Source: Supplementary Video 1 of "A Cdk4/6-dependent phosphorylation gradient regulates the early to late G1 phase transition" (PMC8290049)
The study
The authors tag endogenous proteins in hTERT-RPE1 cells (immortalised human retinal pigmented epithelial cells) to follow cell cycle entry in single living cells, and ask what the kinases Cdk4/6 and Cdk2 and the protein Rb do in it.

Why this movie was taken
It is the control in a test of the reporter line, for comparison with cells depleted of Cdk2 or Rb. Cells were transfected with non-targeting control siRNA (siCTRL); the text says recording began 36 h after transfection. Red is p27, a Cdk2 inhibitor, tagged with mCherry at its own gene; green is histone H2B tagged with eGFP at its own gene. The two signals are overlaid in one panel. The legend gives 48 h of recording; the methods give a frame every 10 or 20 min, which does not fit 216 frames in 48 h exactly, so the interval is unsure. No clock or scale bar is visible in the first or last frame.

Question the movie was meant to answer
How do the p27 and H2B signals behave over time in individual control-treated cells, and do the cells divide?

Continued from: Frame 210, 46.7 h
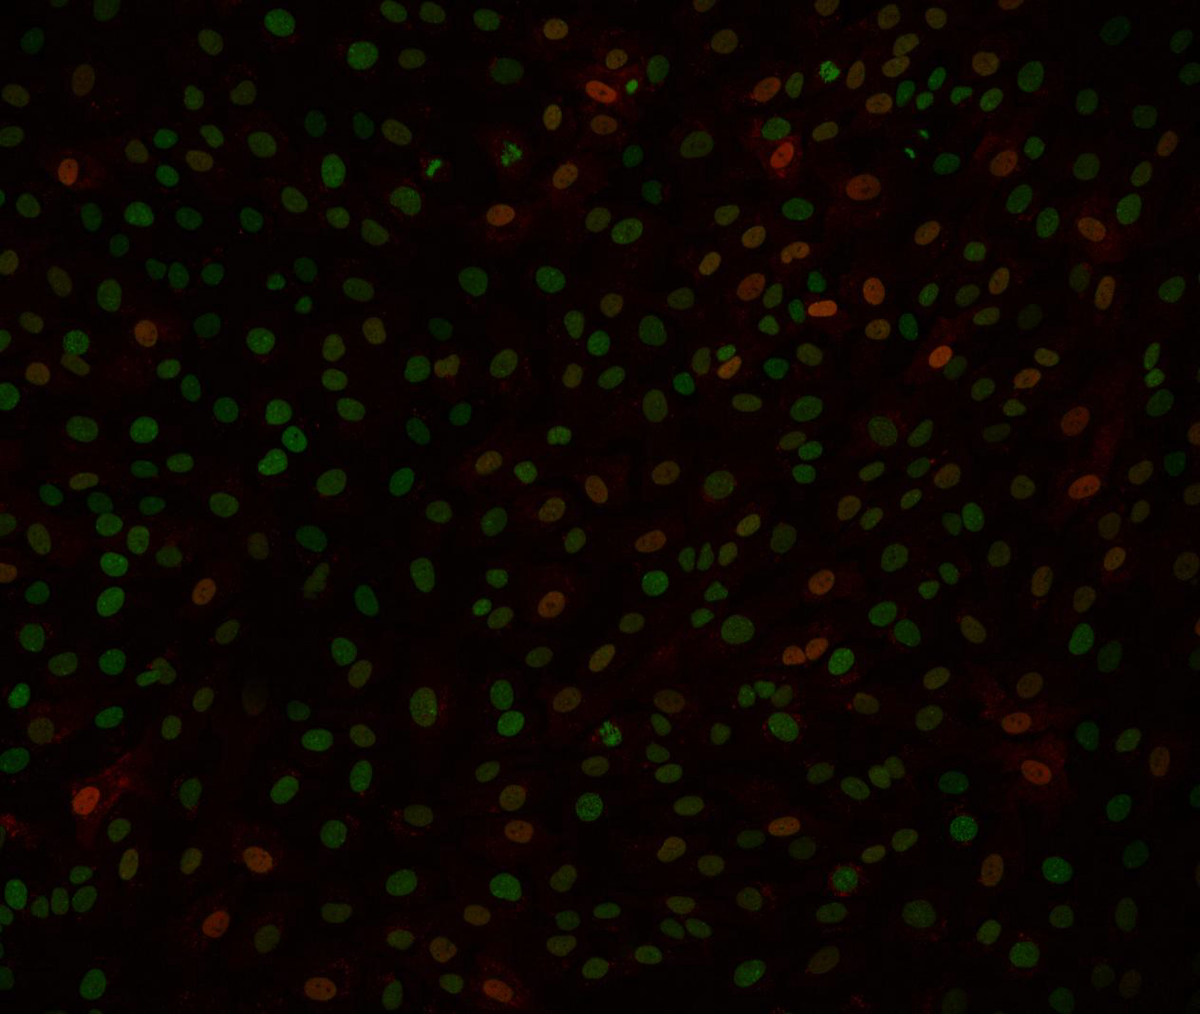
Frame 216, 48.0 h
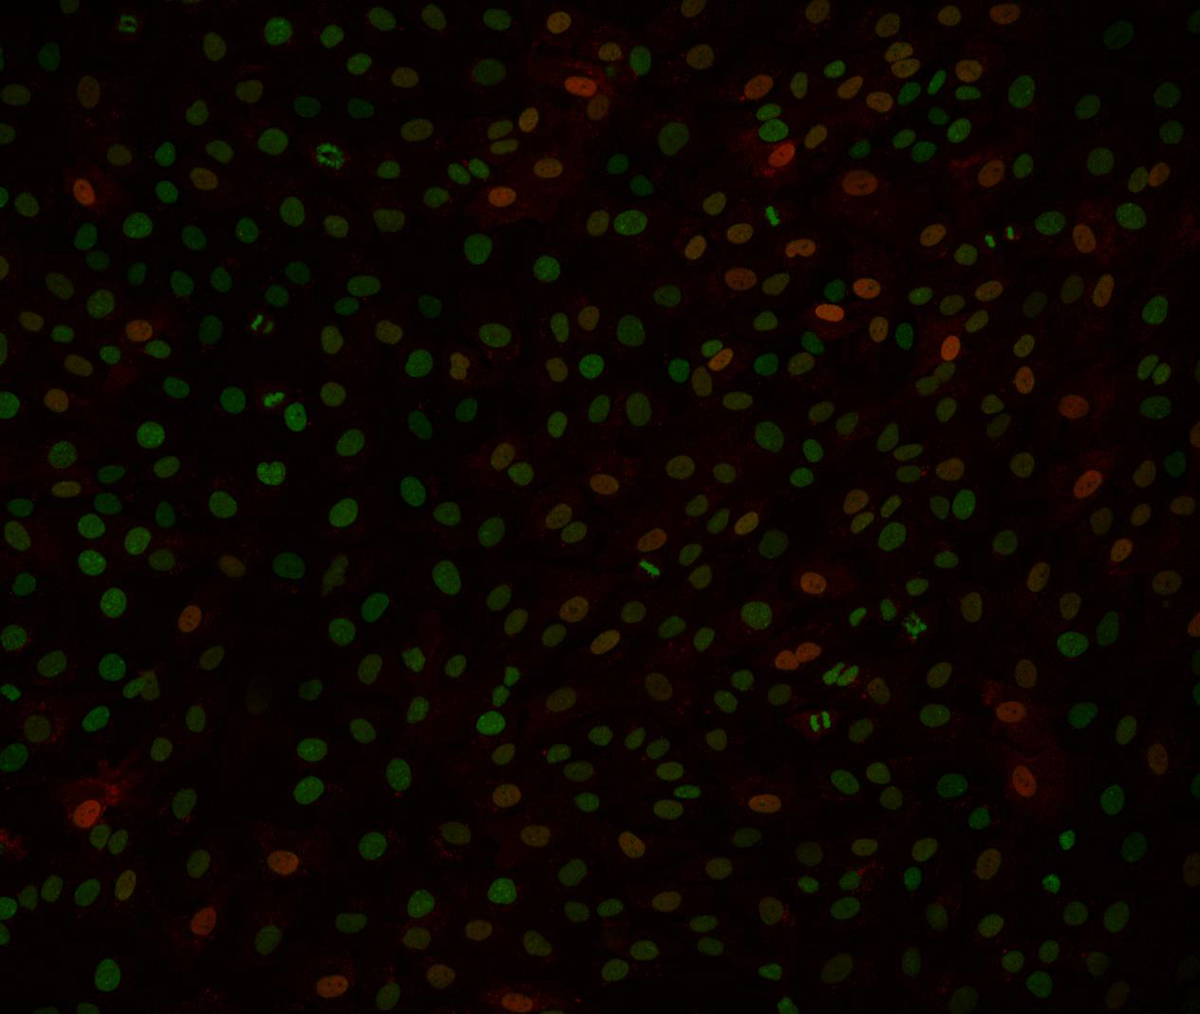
The control cells end the movie still cycling, with about ten in mitosis at 48.0 h. Two H2B-bright, p27-poor cells at lower centre enter anaphase and leave small daughters by 47.1 h. Just to their left, a large nucleus with modest p27 condenses at 46.9 h, separates at 47.1 h and forms two irregular nuclei by 47.6 h. This is the formerly p27-rich cell that began losing p27 near 38 h, so a cell can hold high p27 for many hours and still re-enter the cycle. Beside it, one of two touching H2B-bright nuclei divides at 47.6-47.8 h while its partner stays in interphase, so contact does not synchronise mitosis.

Nuclei rise from about thirty to about four hundred, nearly all by division. Cells followed from birth to their own division take a median of 56 frames: 12.5 h on these labels, about 19 h with 20 min frames (72 h in total). RPE1 cells usually take most of a day, so my rates are probably too fast.

The most p27-rich cells remain undivided. With Cdk2 and Rb presumably intact, p27 loss precedes nearly every division, incomplete loss permits it, and probable G0/G1 delays vary widely.

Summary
Control RPE1 cells run a repeated p27 and H2B cycle. After mitosis, daughters regain nuclear p27 over a few hours. p27 peaks about a quarter of the way through the cycle, then falls. Total nuclear H2B stays flat for about the first 40% of the cycle, then roughly doubles as p27 disappears, and mitosis follows. This fits p27 destruction by rising Cdk2 activity followed by histone synthesis in S phase; neither is marked directly. About thirty nuclei at 0.0 h become about 170 by 28.4 h and about four hundred by 48.0 h, nearly all by division. A p27-rich subset delays for many hours, and about a third of it later loses p27 and divides. Label times are probably too short: cells take a median of 56 frames between divisions, 12.5 h on the labels but about 19 h with 20 min frames. In the authors' clocked 10 min movie of this line (after palbociclib release), condensed chromatin lasts three to four frames before anaphase, against about one here.

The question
The movie clearly shows that control cells divide; for example, 36.4-37.1 h follows one nucleus into daughters. It also shows how the signals behave in single cells. In 178 cells followed from birth to division, nuclear p27 fell by more than half from its peak before mitosis in 98%, and total H2B rose about twofold. One cell born at 6.3 h gains p27, loses it from about 17 h and divides at 24.1 h. This set leaves out cells that did not divide, and the overlay allows only relative intensities. Roles for Cdk2 or Rb require the depletion movies.

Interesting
First, high p27 is often reversible. Of 31 nuclei that became strongly p27-rich by about 33 h, 11 later lost p27 and divided (for example, p27-rich to about 37 h, divided at 47.1 h), so mCherry build-up alone cannot explain the signal. p27-rich cells are over-represented at upper right and resemble their nearest neighbours, but p27 does not follow local nuclear density, so shared ancestry is likelier than crowding. Trace lineages, and stain for p21 and phospho-Rb.

Second, sisters have similar p27 soon after birth (rank correlation 0.79 in 176 pairs, near zero for unrelated cells born at similar times), so mothers may pass on the tendency to delay. They can still diverge: the sister of the cell above stayed p27-rich to the end. A touching pair right of centre is a poor example. Its nuclei, born near 32 h, never separate and may share one cytoplasm after failed cytokinesis. Their mother carried a compact body against its nucleus, perhaps an engulfed cell; in mouse cortex, cell-in-cell structures accompany cytokinesis defects (PMC9816111). Image membranes.

Third, a few nuclei enter mitosis with modest p27 (near 34 h, 35.5 h and 46.9 h). At most about 5% do so, and autofluorescence is possible. Image untagged cells and add a Cdk2 activity sensor.

